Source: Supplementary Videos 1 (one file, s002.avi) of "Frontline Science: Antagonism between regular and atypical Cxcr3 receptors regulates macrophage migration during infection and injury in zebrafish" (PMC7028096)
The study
The authors compare wild-type zebrafish larvae with mutants lacking one of two Cxcr3 receptor paralogs, cxcr3.2 or cxcr3.3, and test what each receptor does in macrophage behaviour during mycobacterial infection and after injury.

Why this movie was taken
It probably belongs to the tail-amputation experiment, in which the caudal fin of anaesthetised 3-day-old larvae was cut and macrophages were filmed for tracking. Macrophages carry mpeg1:mCherry-F, shown here most likely in an orange-to-white intensity scale on black. Frames are maximum projections (20x objective). The methods give one image every 60 s for 1.5 h after amputation, or every 2 min for 3 h in uncut larvae; this file has only 48 frames, so its interval and duration are unsure. Single panel; no clock, scale bar or labels. The genotype (wild type, cxcr3.2 mutant or cxcr3.3 mutant), the position of the cut and whether this larva was cut are not stated.

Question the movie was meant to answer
How do macrophages move in the tail, how fast and how far, and what shapes do they take?

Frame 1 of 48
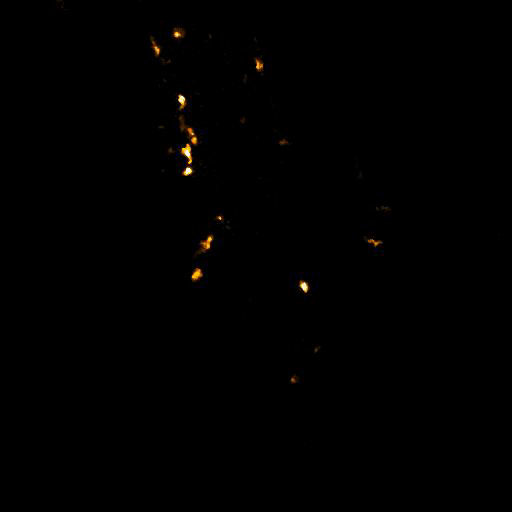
The cells here are macrophages in the tail of a 3-day-old zebrafish larva, made visible by membrane-targeted mCherry driven from the macrophage promoter mpeg1. Skin, muscle and vessels are unlabelled, so the cells' surroundings have to be inferred. At this age macrophages patrol the tissue by extending actin-rich protrusions, adhering and pulling the cell body forward. In other studies, a fin cut draws in both peripheral macrophages and those of the caudal haematopoietic tissue, the peripheral ones earlier (PMC6413720). Cxcr3.2 is known to guide macrophages toward a Cxcl11-type ligand and to support their basal motility (PMC4348563), while Cxcr3.3 is thought to scavenge that ligand and restrain Cxcr3.2 (PMC7053378); the experiment asks how losing either alters movement and shape.

At the start, the macrophages are sparse and lie mostly along two parallel lines. Several form a loose, nearly touching row. Others, widely spaced, including a bright solitary cell, mark a second line across from it. The two lines probably follow the vessel-lined borders of the trunk muscle, one of them beside the caudal haematopoietic tissue, with the trunk toward the upper edge and the tail tip away from it. An isolated, thin, branched cell lies outside the second line, probably in the fin fold. Other shapes range from compact to drawn out into a tail. No wound-like gathering is evident, and one frame cannot reveal direction or speed.

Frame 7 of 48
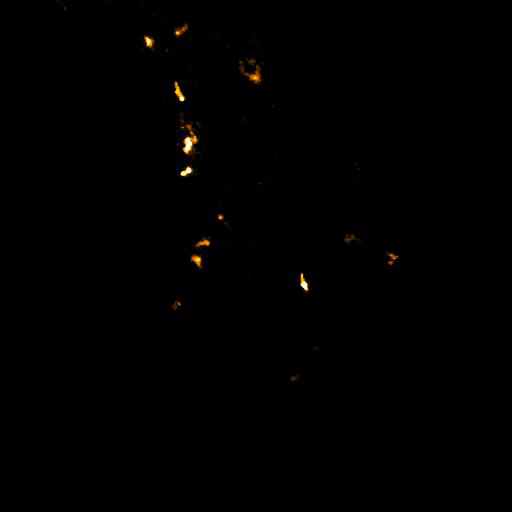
The macrophages are patrolling individually rather than moving toward a common target. Most cells in the row hold their ground while reshaping, which suggests firm adhesion with active actin at the edges. The upper one stretches along the row's axis, and the large bright cell draws in its tail and presses against its neighbour. The bright solitary macrophage similarly pushes out and withdraws processes, rounds up, then extends a thin one, without leaving its place.

Others travel. Near the branched cell, a dim macrophage approaches until the two overlap, then they part in different directions; the projection cannot show whether they touched or which is which afterwards. Lower down, one macrophage closes on its neighbour, while a faint one emerges beside the pair and moves away. It was probably hidden among them at first.

One upper macrophage elongates, then curves into a cup and nearly a ring, perhaps wrapping around an unlabelled structure or beginning engulfment. These opposing headings give no sign yet of wound recruitment.

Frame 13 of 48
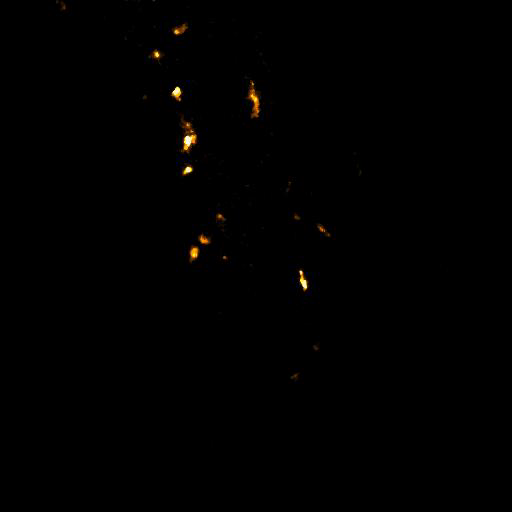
Two modes of behaviour now separate: the macrophages of the row and the bright solitary cell stay anchored, while others travel. Brightness does not divide them cleanly, because the bright cup-shaped cell travels too. The two dim cells near the branched cell's former place move inward along nearly the same diagonal path, one trailing the other, which suggests a shared tissue track or cue. The leader slows once it reaches the line of cells opposite the row, probably the border between fin fold and trunk, and becomes hard to follow there as faint patches. The faint macrophage that left the lower pair reverses and passes back beside it, so it is searching rather than committed to a target.

The cup-shaped macrophage collapses into a compact mass, sends an arm down the tail parallel to the row, then draws its body into it, advancing more than a body length. That rapid repolarisation makes engulfment less likely; the cup was probably spread protrusions. The bright cell above the row takes a shorter step, extending toward the row, shifting its body and rounding up, probably by actin-driven extension and myosin contraction at the rear.

The row itself holds, though its upper cell becomes compact. Headings remain mixed, with no wound-like gathering.

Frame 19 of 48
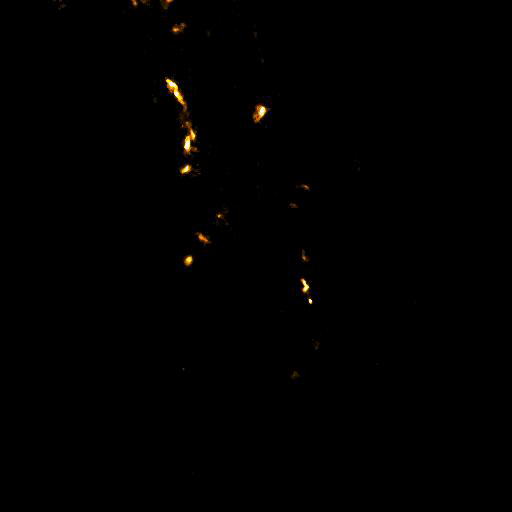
The macrophages keep searching in mixed directions, but the row now gains a member. The small cell just beyond its upper end stretches toward the row, then shifts its body along the extension. It meets the bright upper cell, and the two form one continuous strand along the row's axis. They probably adhere or overlap rather than fuse, and the path supports a shared track such as a vessel or tissue boundary.

The formerly cup-shaped macrophage gathers its elongated body into one end, rounds up and stays put, consistent with rear contraction followed by a pause.

The dim rovers do not cross from the opposite line to the row. One apparently turns where it meets that line and follows it down the tail to the bright solitary macrophage, although their identities blur midway; the turn suggests that this border also guides migration. The solitary cell compacts, rebranches and ends with a small, bright, separate patch, either a process on an unseen thin neck or a shed fragment.

More macrophages enter from the upper edge, but no wound-like gathering appears.

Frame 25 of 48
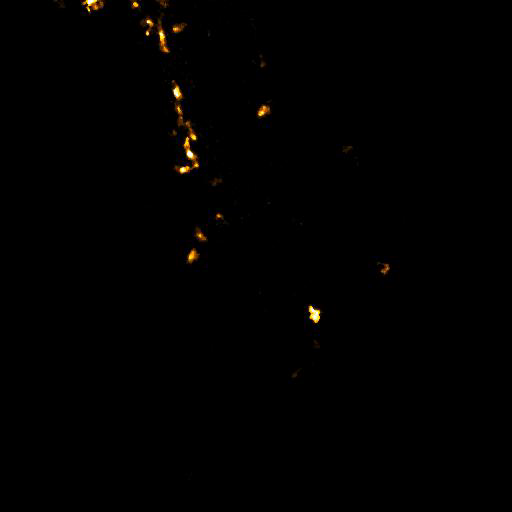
A new stream of macrophages enters from the upper edge along the row's axis: a branched cluster arrives and sends a long process down toward the row. This is the clearest directed movement so far, probably guided by the same tissue track, though early recruitment is possible. The row's upper strand compacts and shifts along that axis, while its lowest cell links to its neighbour by a curved process, making the row nearly continuous.

The bright solitary macrophage, anchored until now, migrates down the tail. It takes up its small patch, spreads and dims, then advances past the patch's former place as a compact, lobed cell. That favours a connected process over a shed fragment. Far behind it on the same line, a dim macrophage appears near the upper edge and also steps down the tail.

The dim rover beside the solitary cell leaves quickly sideways, stretching thin with its bulk leading, then shortens as its rear retracts. Another rover reverses and fades, probably leaving the imaged depth. The formerly cup-shaped cell only extends and withdraws a process. Cells on the two lines thus begin to share a heading away from the trunk, whereas the rovers outside them still diverge.

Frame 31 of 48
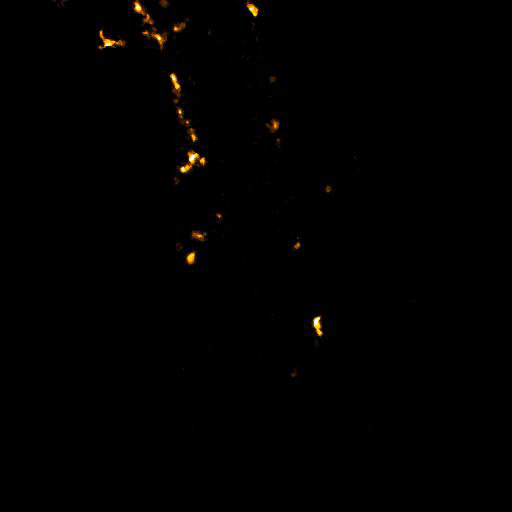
The macrophages keep surveying the tail, and the incoming stream stalls before it reaches the row. Its leading process reaches further toward the row, then pulls back as the strand bunches and branches again; meanwhile the row's top cell stretches toward it without closing the gap. This weakens recruitment as the reason for that advance. A branched macrophage fully enters beside the stream, bending its arms as it advances, and another bright one later appears at the same edge, on the opposite line.

Two dim macrophages approach the formerly cup-shaped cell from opposite sides. One comes down the tail along that cell's line and halts just short of it; the other comes up the tail and ends beside it. Meanwhile the formerly cup-shaped cell dims, spreads and shifts down the tail, perhaps flattening or changing depth. The dim rover that left the bright solitary macrophage reverses, passes close by it and moves up along the line, though it is lost for a frame. A faint cell also leaves the row's lower end and reaches the lower pair.

The solitary macrophage only inches forward, throwing out a long rear process and withdrawing it within about a frame, probably by fast actin extension and contraction. Opposing paths still reveal no shared wound target.

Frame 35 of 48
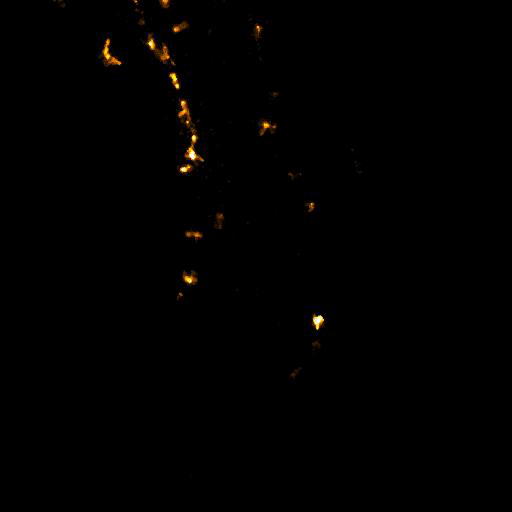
The incoming stream resumes its advance, so the stall I described was only a pause. Its two macrophages clear the upper edge and nearly close the gap to the row's top cell, their leading process probing ahead along the same axis, probably along a shared track.

Others step the same way. The bright member of the lower pair sends out a thin process, moves along it away from its stationary neighbour, then spreads. The bright newcomer at the upper edge stretches thin as it advances. Because the row stays put, this is migration rather than tissue drift. It revives early recruitment as a possibility, but a dim rover travels the opposite way before turning aside, while another heads toward the row with a pause.

A faint macrophage leaves the row's lower end as a thin crescent and reaches a small cell, where they overlap. The formerly cup-shaped cell stretches into a thin, beaded form, perhaps overlapping the dim cell beside it, then rebranches. The bright solitary macrophage rounds up in place, probably pausing between steps.

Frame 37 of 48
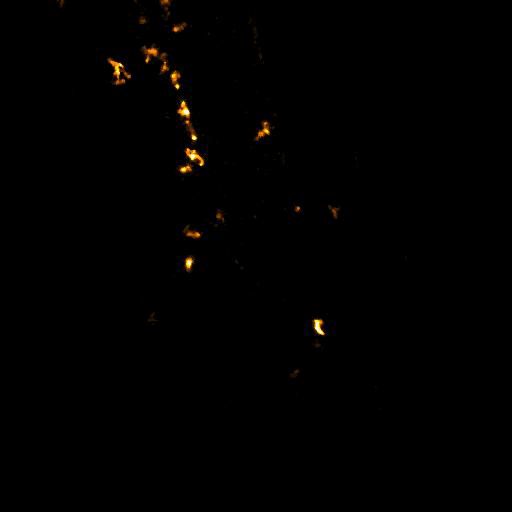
The macrophages meet and separate again rather than accumulating. The leading member of the stream touches the row's top cell, briefly making one strand, then draws back while its follower spreads across the axis. The transient link suggests brief adhesion or overlap on a shared track, not fusion. The row's bright lowest cell similarly meets its neighbour, separates and curls a process into a hook.

The bright member of the lower pair reverses its earlier step: it bends, extends toward its stationary neighbour, and becomes compact closer to it, probably by reversing its front and rear. Meanwhile the faint cell beside it makes one fast step the other way, then slows. This again weakens early recruitment, although the branched macrophage beside the stream keeps advancing.

Two dim rovers apparently diverge, one moving along the tail and the other stepping sideways before nearly stopping; their identities are uncertain. The bright solitary macrophage ends its pause by elongating and bending.

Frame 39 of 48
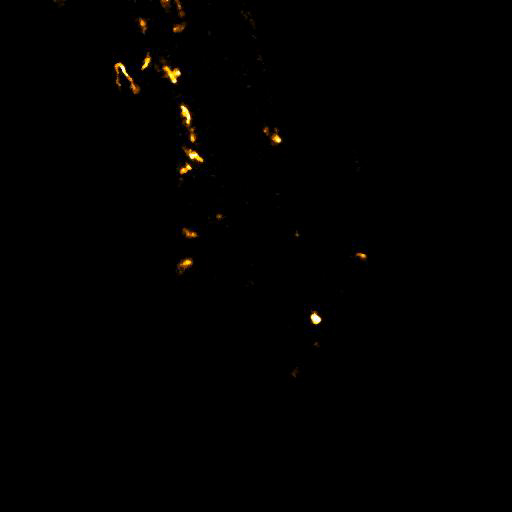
The stream's macrophages reorganise where they meet the row. The follower and the row's top cell first form an arching strand; the arch then breaks, leaving a slim cell behind while most of the signal gathers into a bright, branched mass at the row's top. That mass probably contains two adhering or overlapping macrophages. Beside them, the branched macrophage draws out into a hairpin, one arm lengthening toward the row with bulk at its tip. It may be bending around an unlabelled obstacle or maintaining two competing fronts.

The hook on the row's bright lower cell curls into a rounded shape, then straightens, so it was probably a passing protrusion rather than engulfment. The formerly cup-shaped cell dims as it extends, then shifts its body into the new process.

Two dim rovers now advance along the tail, one veering outward. A faint macrophage steps the opposite way and disappears, perhaps into another depth, while the bright solitary cell rounds up. Shared headings remain local, without accumulation at a wound.

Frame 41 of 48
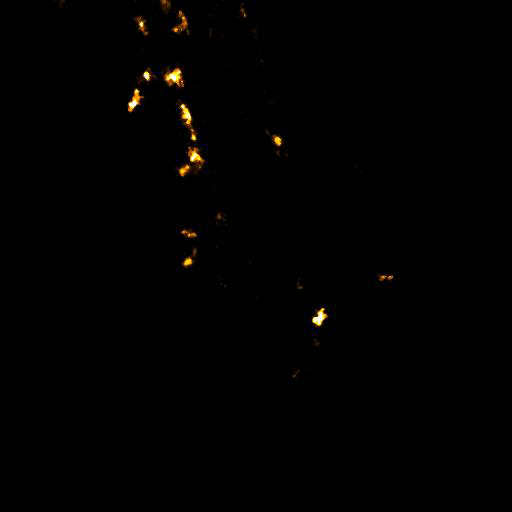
The branched macrophage settles on one front, resolving its hairpin. Its bulk gathers in the longer arm, the other arm vanishes and a thin tail retracts, leaving a compact body advancing parallel to the row. The lost arm was therefore probably a competing protrusion, withdrawn as actin assembly and rear contraction aligned behind one front. The slim cell left by the broken arch moves the same way, then rounds up, while the mass at the row's top stays together and reshapes, suggesting continued adhesion or overlap.

Elsewhere, probing and travel remain distinct. The row's lowest cell extends and withdraws a thin process, and the formerly cup-shaped cell sends short processes in different directions without leaving. The bright solitary macrophage elongates and becomes lobed but hardly advances. Meanwhile, one dim rover accelerates outward, stretching into two connected lobes, and a fainter one moves quickly toward the solitary cell. Several cells now share a heading along the tail, which is compatible with early recruitment, but they do not converge on a common site.

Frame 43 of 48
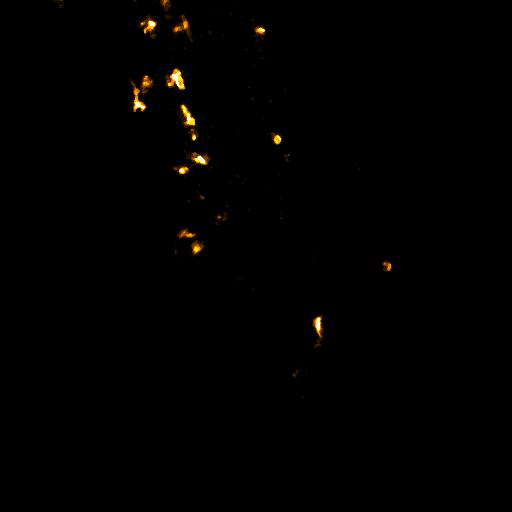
The macrophages extend processes and then pull their bodies into them, each on its own schedule. In the lower pair, the bright member reaches toward its neighbour, moves into that process within a frame or two, and stops beside it as a compact cell. The branched macrophage's single front did not last: it splays into three arms, then keeps a forked front and a long rear process that reaches the slim cell behind, which dims and spreads. Competing actin-rich fronts have probably reappeared, so its alignment was temporary.

The row's two lowest cells lose contact, while the formerly cup-shaped cell withdraws its thin process and rounds up, probably pausing. The faint rover that was heading for the bright solitary macrophage reaches its side as a thin arc and is then lost against it. The solitary cell narrows to a taper that touches a small faint patch just beyond it; that patch has kept its place throughout, so it may be a stationary cell or tissue autofluorescence. The outward rover curls, rounds up and edges back only slightly. A newcomer moves in from the upper edge down the tail, compacting and brightening. The newcomer continues the flow away from the trunk, but the cells still do not converge.

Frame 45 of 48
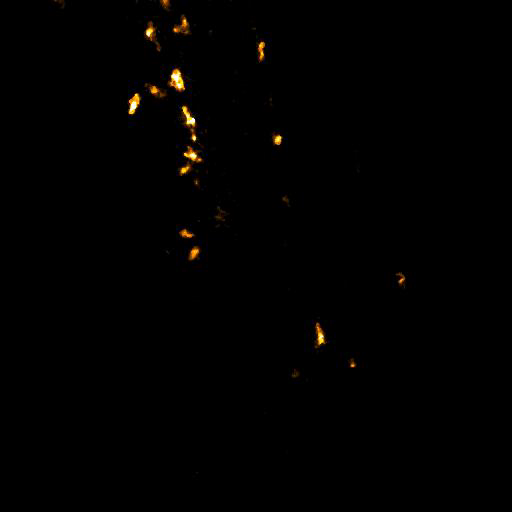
The macrophages again turn brief contacts into separations, each choosing its own front. The branched macrophage loses its fork and long rear process and contracts into one compact body, while the slim cell it was touching pulls away toward the row's bright top mass. That contact was therefore temporary. The row's two lowest cells likewise link through a process, then part within about a frame as the upper one rebranches.

Travel still follows extension first. The newcomer near the upper edge stretches into two lobes along the tail, then its body follows, probably by rear contraction. The bright solitary macrophage shifts its bulk into its tapered end, reversing its taper, and moves down the tail over the stationary faint patch. A small compact cell emerges on its far side and steps away down the tail. It is probably the faint rover that was lost against the solitary cell, since its heading and pace match, but a shed fragment cannot be excluded. The outward rover stretches, then takes a short step outward and down the tail.

The formerly cup-shaped cell stays rounded. Several cells again move along the tail, but without converging on a wound site.

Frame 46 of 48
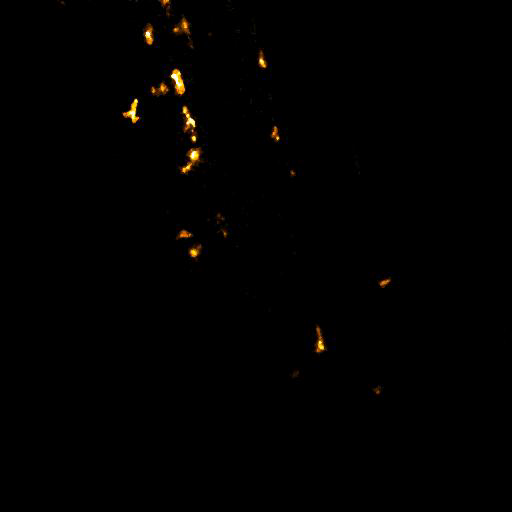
The macrophages keep switching between rounded and branched states, so each compaction is only a brief step. The branched macrophage, compact a frame ago, already splays short arms from one end while holding its place. Competing actin-rich fronts have probably returned. The slim cell beside it becomes two-lobed as it moves closer to the row's bright top mass. The row's two lowest cells meet again as the upper one draws in its branches and brightens, so their contact repeatedly forms and breaks.

The newcomer near the upper edge advances along the tail with its bulk in front and a tapered rear, supporting rear contraction. The formerly cup-shaped macrophage ends its pause, stretching and dimming.

The small cell that emerged beside the bright solitary macrophage takes another long step down the tail on the same heading, as a migrating cell would and a shed fragment probably would not. The solitary cell gathers its bulk at its leading end, opposite its thin taper. The outermost rover instead moves back toward the row, so headings are not fully shared.

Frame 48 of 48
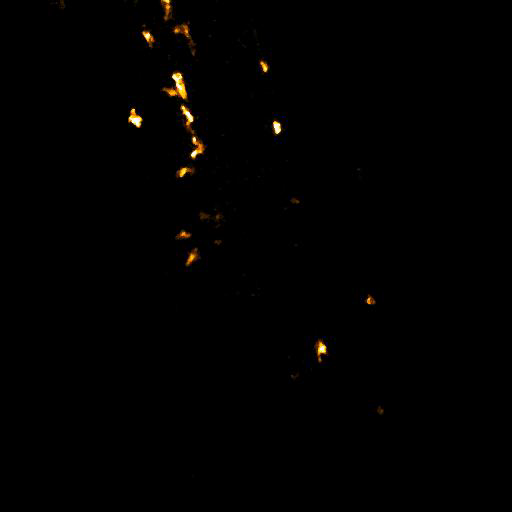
The macrophages end the movie still probing, pausing and repolarising. The slim cell completes its approach to the row's bright top mass and meets it side-on, probably adhering or overlapping. At the row's lower end, the contact breaks again: the upper cell rebranches toward the cell above it, leaving its lower neighbour separate. The branched macrophage forks, then compacts within a frame, while the formerly cup-shaped cell contracts and brightens, probably as its spread membrane gathers.

The bright solitary macrophage shifts its bulk forward and its taper flips to the opposite end, suggesting another switch of front. The newcomer rounds up, then steps along the tail. The outer rover first moves toward the row, then turns down the tail; the small migrating cell farther out makes one quick step and nearly stops.

By now the macrophages have shifted the balance of the field: the labelled area in its trunk-side part has grown about threefold since the start, while the rest has barely changed. Cells therefore enter from the trunk and move down the tail, yet no shared destination emerges. This fits surveillance along tissue tracks, or recruitment that is weak or still early, with a wound outside the field also possible. Without genotype or interval, neither Cxcr3's role nor absolute speed can be judged here.

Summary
Macrophages survey the larval tail by extending protrusions, shifting their bodies into them, retracting the rear and then pausing or choosing a new front. The shape changes fit actin-driven extension and myosin contraction, though neither protein is labelled. Only frame numbers are certain: the movie would span about 47 minutes at one frame per minute, or 94 at one per two.

The cells lie mainly on two parallel lines, probably the borders of the trunk muscle: a crowded row and, opposite it, a sparser line holding the solitary and the formerly cup-shaped cells. In frames 1–13 the row holds its place while dimmer rovers cross the tissue outside the sparser line, probably fin fold. By frame 19 the row gains a member along its axis. From frame 20 more macrophages enter from the trunk side, and the solitary cell begins migrating down the tail. The stream pauses by frame 31, advances by frame 35 and touches the row in frames 36–39. In frames 41–48 cells keep repolarising and making contacts, most of them brief. Over the movie the total labelled area nearly doubles, almost all of it in the trunk-side part, but no wound-like cluster forms.

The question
The movie answers this partly. Movement is intermittent and varies between cells. Row cells barely shift, whereas the solitary macrophage (mostly after frame 19) and the formerly cup-shaped one each end roughly four body lengths farther down the tail. Rovers can step one to two body lengths in a single frame. The late newcomer and the outer rover each cover at least two body lengths between frames 43 and 48. The bright travellers on the two lines show a net heading away from the trunk, while the rovers often reverse (frames 25–37, 46–48), so no common destination appears.

Shapes include rounded, elongated, forked, branched and hairpin forms, and single cells switch among them within one or a few frames (37–48). Without scale or interval, true speed and distance cannot be given. Two other movies from the same file set show macrophages massed in a band across the distal tail from their first frame, as expected at a cut; this larva shows no such band. It may be uncut, cut but recruiting poorly, or cut outside the field. Other work links Cxcr3.2 loss to slower basal migration (PMC4348563) and Cxcr3.3 loss to greater motility and recruitment (PMC7053378), but with genotype and cut status unstated, this larva cannot be assigned to either.

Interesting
1. Macrophages repeatedly join or approach the row along its own axis (frames 19, 25, 35–39), and others use the opposite line in both directions (frames 15–19, 25–31, 43–48). A vessel or tissue boundary may guide and retain them. I am moderately sure of the paths, unsure of their cause. A vessel reporter such as kdrl:GFP would show whether they follow endothelium.

2. Many contacts form and break quickly (frames 37–48), although the mass at the row's top persists from frame 39. A faint rover also seems to pass the solitary cell and continue down the tail (frames 41–46). Macrophages may redirect each other on contact, or merely overlap in projection. My confidence is low. Fast, depth-resolved imaging with mosaic membrane labels could separate contact from overlap and test whether turning follows touch.

3. Many dim cells roam while many bright cells stay local, but the solitary and formerly cup-shaped cells both migrate, so brightness is a poor guide. Two dim patches below the solitary cell never move and may be autofluorescence rather than macrophages. The pattern could reflect depth, cell spreading or macrophage state; I am unsure. Tracking in three dimensions with a second macrophage reporter and an activation reporter such as tnfa:GFP would help distinguish these.

